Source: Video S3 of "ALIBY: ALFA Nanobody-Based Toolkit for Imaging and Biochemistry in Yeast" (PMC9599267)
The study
The authors build plasmids for putting a small epitope, the ALFA tag, on budding yeast (Saccharomyces cerevisiae) proteins and detecting it in live cells with a fluorescent nanobody. They compare proteins tagged this way with the same proteins fused directly to GFP.

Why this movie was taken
It is the conventional GFP version of Bni5, a protein that interacts with the septin ring at the mother-bud neck, for comparison with the ALFA-tagged version in another movie. There is no ALFA tag or nanobody in this strain. Three panels show the same field: left, Bni5 fused to GFP at its C terminus (green); middle, Cdc3-mCherry, a septin used as bud neck and cell cycle marker (red); right, merge. Live cells were imaged by laser scanning confocal microscopy, with 7 z-slices 0.5 µm apart; time-lapse images were projected for display. One frame per min, printed clock 0 to 150 min. Scale bar 5 µm.

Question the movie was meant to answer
Where is Bni5-GFP relative to the Cdc3 marker, and how do its location and brightness change over time as cells grow and divide?

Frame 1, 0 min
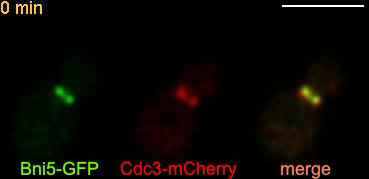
This budding yeast cell is growing a daughter through a narrow neck held by a septin collar, a membrane-bound lattice of filaments in which Cdc3 is a core subunit. In earlier work the septins assemble as a ring at the bud site before budding, form an hourglass-shaped collar as the bud grows, then rearrange into two rings flanking the division site at cytokinesis. The collar is a scaffold and diffusion barrier. Bni5 binds it peripherally, helps stabilise it and tethers the myosin Myo1 there before cytokinesis; other studies find that Bni5 starts leaving about 10 min before the collar splits (PMC12591035). The movie tests whether Bni5-GFP follows that schedule relative to Cdc3-mCherry, giving a reference for the ALFA-tagged version. One caution is that GFP on the C terminus, as here, weakens Bni5 binding to septins in that work.

The cell is now in its budded phase, before collar splitting: a bud about 2 µm across, clearly smaller than its mother, is joined by a neck carrying one undivided band of Cdc3. Bni5 is concentrated on the same band, with little in either cytoplasm, so most detectable Bni5 is probably septin-bound. Both proteins look like paired spots about 0.8 µm apart, as expected for a collar seen side-on, where more labelled protein lies along the line of sight at its edges; these are not two separated rings.

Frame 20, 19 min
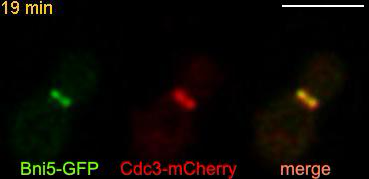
The daughter is still growing while the septin collar holds the neck: the bud enlarges from about 2 to 2.5 µm across, and Cdc3 stays in one undivided band. The cell has therefore not reached the collar splitting that accompanies cytokinesis. Bni5 remains on that band throughout, without spreading into the bud cortex or visibly building up in the cytoplasm, which supports stable recruitment to the collar as a whole. Individual Bni5 molecules could still exchange, which these images cannot test; in other work this C-terminal GFP fusion turns over quickly at the neck (PMC12591035).

The collar is gaining septin. Neck Cdc3 rises by about 40% while mCherry in the cytoplasm stays level, so a general change in brightness or focus explains it poorly. Collars are known to keep recruiting septins as the bud grows. Bni5 fluctuates from minute to minute but ends close to where it began, so the band leans toward Cdc3 because septin accumulates, not because Bni5 leaves.

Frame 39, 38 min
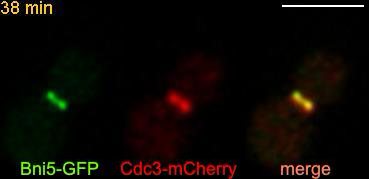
The daughter keeps growing through an intact neck: the bud widens from about 2.5 to nearly 3 µm while the lobes of the septin band stay about 0.8 µm apart. Growth therefore enlarges the bud without visibly widening its collar-bound neck. Cdc3 remains one undivided band, so the cell is probably still before mitotic exit and the collar splitting that accompanies cytokinesis.

Bni5 stays on that collar throughout, with no lasting loss or spread into either cytoplasm. It rises slightly to a plateau from about 22 min, which argues against steady GFP bleaching. Cdc3 continues its slower climb, now up by more than half since the start, although part of this later rise is shared by the cytoplasm and may reflect brighter mCherry overall. The balance between the two proteins swings within minutes around these trends, which fits a collar still maturing with its Bni5 load maintained.

By 38 min Bni5 forms a thinner bar than Cdc3, which extends slightly beyond it along the mother-bud axis. Bni5 might favour the middle of the collar, but greater blur or brighter display of mCherry could produce the same difference.

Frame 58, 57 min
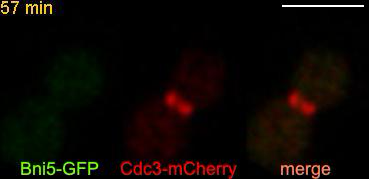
Bni5 is released from the septin collar as the collar itself begins to rearrange. Bni5 fades slowly from about 41 min and then fast from about 49 min. Only weak spots at the neck edges remain by 51 min, and none is detectable by 54 min. Cdc3 stays bright at the same neck, so neither focus drift nor loss of the septins explains this, and slow GFP bleaching fits poorly with such a rapid drop to background.

From about 54 min the two Cdc3 lobes move apart, from about 0.8-0.9 to 1.0 µm, and the band thickens along the mother-bud axis from about 0.6 to 0.7 µm. That is probably the collar becoming two closely spaced rings at the onset of cytokinesis, not yet resolved here. In earlier work, Bni5 starts leaving about 10 min before this transition, slowly and then rapidly, and is gone by its end, helped by Gin4 phosphorylation of Bni5 (PMC12591035). The same schedule seems to run here. Iqg1 also holds Myo1 at the neck by this stage, so losing Bni5 need not release myosin.

GFP looks slightly brighter in the mother's cytoplasm, consistent with dispersal, but too faint to exclude degradation.

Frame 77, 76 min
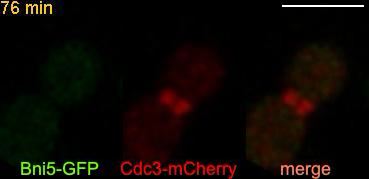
Bni5 stays off the division site for the whole interval while septins remain there without it. Cdc3 keeps two lobes about 1 µm apart in a band thicker along the mother-bud axis than it was while Bni5 was bound. This fits two closely spaced rings flanking the division site better than a persisting hourglass collar, although no second band is resolved. In other cells of this study imaged the same way, the septin band thickens when Myo1 contracts, and resolvable double rings appear within about 10 min of Bni5 loss. Mother and daughter are therefore probably completing cytokinesis and septum formation here, with the rings confining the division machinery between them. No membrane or septum marker confirms this.

The daughter is now about 3.5 µm across and has hardly enlarged since 57 min, as expected once bud growth stops around mitotic exit.

Cdc3 falls by roughly 15%, in keeping with earlier work in which septins are lost as the rings split, and its lobes look broader at 76 min, when the rings may be moving further apart. Cytoplasmic GFP remains faint and even, leaving dispersal versus degradation of Bni5 unresolved.

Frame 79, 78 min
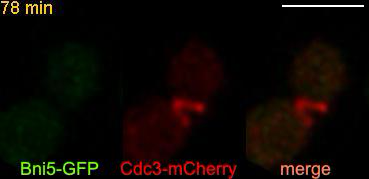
The septins now sit in two structures, one with the mother and one with the daughter, and the cells are probably hinging apart. Cdc3 changes from two lobes to three spots at 77 min, then to a V at 78 min. Its arms still meet at one edge of the neck, but gape by about 1.2 µm at the other. The mother's arm is as long as the old neck ring, and the corner of the V shifts about 0.7 µm relative to nearly stationary cells, as expected if each cell rolls on a hinge where the last wall still joins them. This sudden one-sided opening fits breakage of the septum, which is digested by chitinase and glucanases made under the daughter's Ace2 program (PMC4951512), better than collar splitting alone, which would part the rings more evenly. No septum or membrane marker confirms this.

The opening comes about 23 min after Bni5 disappeared. In another cell of this study, the same V appears about 26 min after Myo1 finishes contracting, so it reports cell separation well after cytokinesis.

Bni5 is undetectable on either arm, so it does not return to the split septins here. The daughter's arm looks brighter at 78 min, possibly just from its tilt.

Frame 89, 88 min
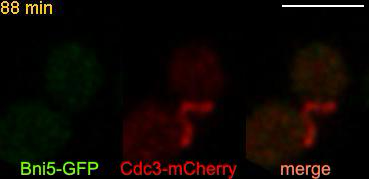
The mother is probably building a new septin ring beside the old division site, while the two old split rings remain as the arms of the V. At 81 min the mother's arm is still little longer than the old neck. By 84 min a new Cdc3 spot appears beyond its far end, and by 86-88 min a bright bar with two lobes about 0.6-0.7 µm apart stands there, nearly detached from the corner at 85 min. The arm reaches about 2.4 µm because new ring and old ring lie in line. This is the axial pattern of haploid yeast, in which new septins appear next to the old ring (PMC10617600).

The daughter's arm stays about 2 µm long without a second structure, so it is most simply its old ring seen edge-on, somewhat wider than the neck. The gap between arm tips doubles to about 2.5 µm, partly because the new ring lies at the mother's far tip and partly through further opening of the hinge. The cell bodies barely move, which is compatible with each rolling about the hinge.

Bni5 is still undetectable on either arm, so early Cdc3 accumulation does not require visible Bni5.

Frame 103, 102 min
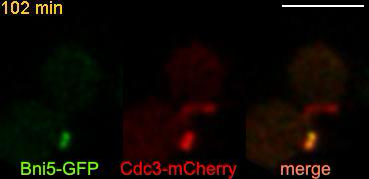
The mother is organising a new septin ring for its next bud, and Bni5 returns to it. Between 88 and 93 min the Cdc3 link to the old division site fades, leaving a compact bar about 1.2 µm long as the mother clears its old ring.

Bni5 first becomes clear there at 93 min, about 40 min after it vanished from the old neck, and brightens strongly by 100 min. The new Cdc3 bar was already visible at about 84 min, so this Bni5-GFP follows the septins by roughly 8-9 min. By 102 min both form a short bar, with two close Bni5 lobes, as expected for a ring seen edge-on. The lag may not describe normal Bni5: in earlier work, Bni5 with GFP on its C terminus arrives about 12 min after the septins, around bud emergence and through the kinase Elm1, whereas N-terminally tagged Bni5 arrives with them (PMC12591035). No bud is visible yet.

The daughter's Cdc3 stays as a line or two spots about 2 µm across without Bni5, so Cdc3 alone does not suffice. Septin state, Elm1 or cell cycle stage could gate binding; the daughter's old ring is a split ring, and the smaller cell may still be in G1.

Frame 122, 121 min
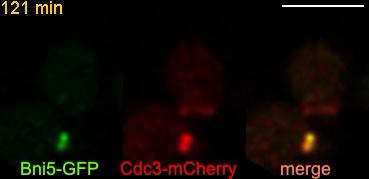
The mother keeps Bni5 on its new septin ring and starts a new bud through it, while the daughter slowly loses Cdc3 from its side. In the mother, both proteins stay confined to a bar about 1.2 µm long. Bni5 rises relative to Cdc3 until about 118 min, then holds, so loading approaches a plateau. On the side of the bar away from the mother's body, a faint patch of cytoplasmic fluorescence grows from about 107-110 min in both channels and by 121 min extends about 1.2 µm beyond the bar. The bar itself does not brighten in step, so this is probably the emerging bud, and the septin band now marks its neck. Bni5 loading thus begins before the bud can be seen and continues as it emerges.

The daughter's two Cdc3 spots fade into a weaker line about 2 µm across, still without detectable Bni5. Bleaching alone fits poorly because the mother's Cdc3 stays bright, although fresh septin could replenish it. The daughter is probably dismantling its old split ring during a longer G1, as is typical of smaller daughters.

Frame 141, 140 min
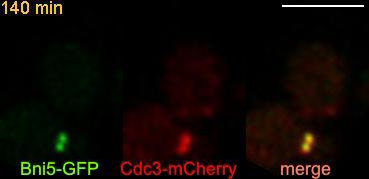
The mother holds Bni5 stably on the septins at the neck of its small new bud while the daughter goes on clearing Cdc3 from the old division side. In the mother, the bar stays about 1.2 µm long and Bni5 keeps pace with Cdc3, with only short swings in their balance. Bni5 loading has therefore levelled off and no new release has begun, as expected for a collar early in the budded phase. Its two lobes, about 0.6 µm apart, are now more equal, as expected for a ring or collar evenly occupied by Bni5. Beyond the bar, away from the mother's body, the faint cytoplasmic patch persists and spreads slightly further in both channels, so the small bud is still growing, though only slowly.

The daughter's Cdc3 weakens to about twice the surrounding cytoplasm. The spot nearest the mother is usually the dimmer and the far one lasts better, but both can still be made out, so the old ring is thinning as a whole without one side clearly going first. Tilt or bleaching may contribute. Without a new Cdc3 cluster or Bni5, the daughter is probably still in G1.

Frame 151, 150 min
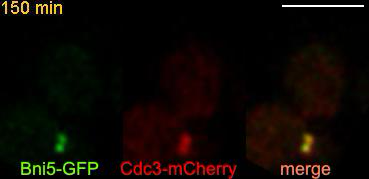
The mother keeps Bni5 loaded on the septins at its new bud neck, while the daughter's old septins fade almost to cytoplasmic background. In the mother, Bni5 and Cdc3 remain as two overlapping lobes in a bar about 1.2 µm long. Both dim by 150 min, Bni5 a little more, but because they dim together this fits bleaching or a small focus change better than selective Bni5 release. The bud beyond the bar is faint but persistent, reaching about 1.5 µm past it, so Bni5 is again on septins in a budded cell, as at the start of the movie.

The daughter's Cdc3 remnant is weak and flickering: both spots can be seen at 142 and 147 min, but little is left by 150 min, though general dimming may exaggerate the final step. No new Cdc3 cluster or Bni5 appears there.

Over the movie, Bni5 occupies the first collar, leaves by 54 min as that collar probably splits, and returns from 93 min only to the mother's new septins. Binding of this Bni5-GFP therefore depends on septin state, partner proteins or cell cycle stage, not on Cdc3 alone.

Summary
Septins form a scaffold at the yeast bud neck, and Bni5 binds it for only part of the cell cycle. From 0 to about 40 min, the bud grew from 2 to nearly 3 µm across while Cdc3 and Bni5 shared one undivided band, which steadily gained Cdc3. Bni5 then faded from 41 min and was undetectable by 54 min. At about that time the Cdc3 band widened and thickened, probably as the collar became two closely spaced rings at cytokinesis. At 77-78 min, Cdc3 opened into a V with one arm on each cell, probably because the septum broke and the cells hinged apart. From about 84 min, the mother built a new septin ring beside its old one, whose remnants faded by 93 min. Bni5 became clear on the new ring at 93 min, brightened by 100 min and levelled off by about 120 min, as a small bud emerged there. The daughter's old ring faded almost to background by 150 min without regaining Bni5, probably during a longer G1.

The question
The movie answers this clearly for location and partly for timing. When detectable, Bni5-GFP lies on Cdc3-marked septins (0 and 121 min), though not all Cdc3 carries it: Bni5 is absent from the Cdc3-positive neck at 57 min, from both arms at 78 min and from the daughter's septins at 121 min. It is fairly steady during bud growth, is lost from 41 to 54 min and returns to the mother's new septins from 93 min, persisting to 150 min. Cytokinesis is inferred from septin shape, the next bud is faint and only one mother-daughter pair is shown, so exact cell cycle timing and variability remain open.

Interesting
First, Bni5 leaves just as the Cdc3 band changes shape, about 23 min before the rings visibly part. In earlier work Bni5 starts to go about 10 min before the collar splits, and its departure helps the collar remodel (PMC12591035). That order fits here, but the rings are too close to resolve. Super-resolution imaging with Myo1 and spindle markers would test it.

Second, Cdc3 accumulates on the mother about 8-9 min before Bni5-GFP is clear at 93 min. This need not reflect normal Bni5: C-terminally tagged Bni5-GFP is known to arrive about 12 min late and to rely on Elm1, whereas N-terminally tagged Bni5 arrives with the septins (PMC12591035). I am confident of the lag in this cell, less so of its cause. Comparing N- and C-terminal tags and the ALFA version in many cells would test this.

Third, the daughter keeps Bni5-free septins for about an hour while the mother loads a new ring. This may reflect delayed Start in a small daughter and slow disassembly of a split ring that Bni5 does not bind. The asymmetry is clear in this pair, its cause uncertain. A Whi5 reporter would test G1 delay, and photoconvertible Cdc3 would distinguish old septins from new.

